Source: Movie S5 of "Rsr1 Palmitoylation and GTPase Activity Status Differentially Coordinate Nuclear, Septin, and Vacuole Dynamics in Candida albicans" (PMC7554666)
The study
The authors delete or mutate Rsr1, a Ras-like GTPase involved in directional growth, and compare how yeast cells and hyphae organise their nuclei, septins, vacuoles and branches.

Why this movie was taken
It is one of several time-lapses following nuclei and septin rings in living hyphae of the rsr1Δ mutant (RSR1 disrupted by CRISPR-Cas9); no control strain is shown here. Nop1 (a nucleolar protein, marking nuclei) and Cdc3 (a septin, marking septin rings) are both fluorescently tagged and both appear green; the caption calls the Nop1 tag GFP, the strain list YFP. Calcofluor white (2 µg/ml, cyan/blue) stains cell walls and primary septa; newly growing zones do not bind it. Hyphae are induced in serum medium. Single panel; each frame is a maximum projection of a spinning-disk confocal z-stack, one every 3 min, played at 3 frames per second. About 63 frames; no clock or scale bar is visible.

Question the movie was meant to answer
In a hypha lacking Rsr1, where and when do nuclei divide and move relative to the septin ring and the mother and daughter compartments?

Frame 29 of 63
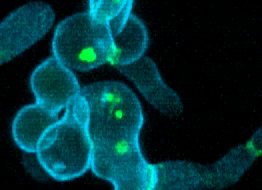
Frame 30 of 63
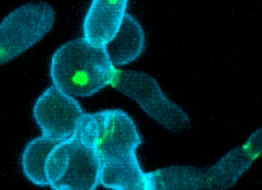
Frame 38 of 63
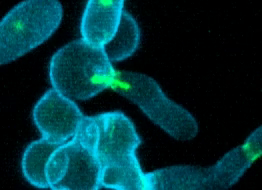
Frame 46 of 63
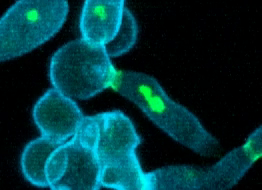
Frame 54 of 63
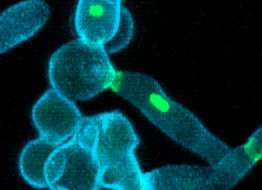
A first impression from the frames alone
The large mother compartment may have lost turgor or lysed within one interval, while its septated tube survived. My earlier note read the frame 29 to 30 change as rolling, but deflation now fits at least as well. Seen: the large cell becomes smaller and angular in one interval, its three nucleoli vanish and do not return in 33 further frames, and its wall keeps a fixed bump. It shows no later growth. Neighbouring cells keep roughly their sizes but shift toward the space it gave up, while the tube and forward Cdc3 ring barely move. Rolling should change other profiles too and would not easily hide three nucleoli for so long. Inference: the compartment ruptured or collapsed, and the septum completed shortly before sealed off the tube, which keeps its ring and a dim Nop1 focus. This would also weaken use of the cell as a healthy example of nuclear sorting. The cause is unknown: phototoxicity, calcofluor stress, crowding or a wall defect are all possible.

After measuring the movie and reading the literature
One cell deflates suddenly; its walled-off tube does not
In one mutant Candida cell, a large compartment shrank by about a quarter along its length within three minutes and lost its bright nucleolar spots for good, while the tube beyond a septum laid down about half an hour earlier kept its shape, its septin ring and a moving faint spot.

This rests on one cell. Whether its membrane ruptured, why, and whether the tube stayed alive cannot be tested here: there is no viability dye, no brightfield image, no raw z-stack and no comparable wild-type movie.

The movie follows the upper round cell. Beside it lies a larger cell: a round lobe with a broad outgrowth, several nucleoli, and a tube. At the tube base an undivided septin ring splits and a calcofluor bar appears at about frame 18, reaching full brightness by frame 22. The septum was thus built about 21-36 minutes before the event.

Between frames 29 and 30 the large compartment deflates. The distance from its top to the tube drops from 80 to 60 pixels, after ten frames at 77-80. The wall becomes angular, calcofluor signal inside rises, and the compact nucleoli vanish; a green streak along the old septin bars fades by frame 42 and nothing compact returns in 34 frames. The same detector still finds nucleoli in other cells. Neighbours drop about 24 pixels into the space, while the tube region registers within half a pixel, which excludes drift or a splice.

Some measurements go the other way or are weak. Lobe width hardly changes, circle fits scatter, the cluster had begun to move in frame 29, and the tube base shifts by up to 7 pixels. Rolling therefore keeps a small probability, but internal landmarks keep their order and the nucleoli never return. Sudden turgor loss, most likely lysis, is the best reading.

The claim that the tube survived is weaker. It keeps its outline and forward septin ring, and a faint green focus recurs at different places, though it is often undetected. A late bump beside the ring looked like new growth, but it lies where the upper cell's germ tube would emerge after crossing underneath or above, and I no longer count it.

The other three rsr1-delta movies show no collapse (0 of 3).

The source paper makes the event unsurprising: about 40% of rsr1-delta germ tubes lyse in serum and sorbitol rescues them. Its images show germ-tube tips bursting. Figure 4D, made from this movie, jumps from 9 to 96 minutes and crops the collapsed cell. Dead mothers and sealed dead compartments have been counted in Candida hyphae, including wild type. What remains is a single timed live example. The first reader's observation stands; lysis is likely, tube survival only partly supported. The large cell should not be used as a healthy example of nuclear sorting.

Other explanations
1) Rolling or a change of depth, 8%. For: neighbours moved in frame 29, shrinkage is mainly lengthwise, projections limit the z range. Against: bars, calcofluor patches, outgrowth and tube junction keep their order; the fitted neighbour keeps its size; nucleoli absent for 34 frames.
2) Compression by neighbours without death, 4%. For: crowding and an upward push. Against: neighbours enter the space as it shrinks, nucleoli never return.
3) Turgor loss without wall rupture (membrane failure, metabolic collapse): cannot be separated from lysis; part of the remaining doubt.
4) Nucleoli moved into the tube, 1%. Against: septum already built, no matching bright foci arrive.
5) Splice or stage jump, under 2%. Against: tube registration 0.5 px.
6) The tube is also dying slowly, with its ring merely persisting: about 20% and not excluded. For: its focus is faint and often undetected and no growth of it is visible in the field. Against: kept outline, forward ring brightening, focus changing place.

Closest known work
PMC4557417 (opened) is nearest: C. albicans hyphae scored with propidium iodide include dead mothers (9 of 508 wild-type, 25 of 664 chs2 chs8 mutant counts at 4 h), dead end and dead mid-compartments; for the dead end compartments the dye did not enter the next compartment, read as a complete sealed septum. Same: single-compartment death beside a living neighbour. Differs: endpoint staining, other mutant. Left as new: one live sequence with septum age and collapse timed.
PMC7554666 (source, opened): same mutant and bursting, but shown at germ-tube tips.
PMC12884456 (opened): drug-induced lysis of apical, subapical and basal compartments with regrowth from neighbouring septa in A. fumigatus; no such salvage in C. albicans.
PMC5656841, PMC5519613, PMC10023807: abstracts only, septal plugging in moulds.

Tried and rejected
Withdrawn on checking: the late side bump as a new branch of the surviving tube; it probably is the upper cell's germ tube emerging beyond the crossing. Also withdrawn: a tube that is wholly unmoved; its base shifts up to 7 px.
Circle fits unstable, one script crashed; silhouette area in a fixed box is contaminated by neighbours. Whole-box septum brightness did not date the septum; a narrower profile and close views did.
No rupture site or ejected contents found; the faint lower-left object precedes the collapse and its owner is unknown. No collapse in S2-S4. The upper nucleus entering its tube soon after the jolt is a single coincidence; no claim made.

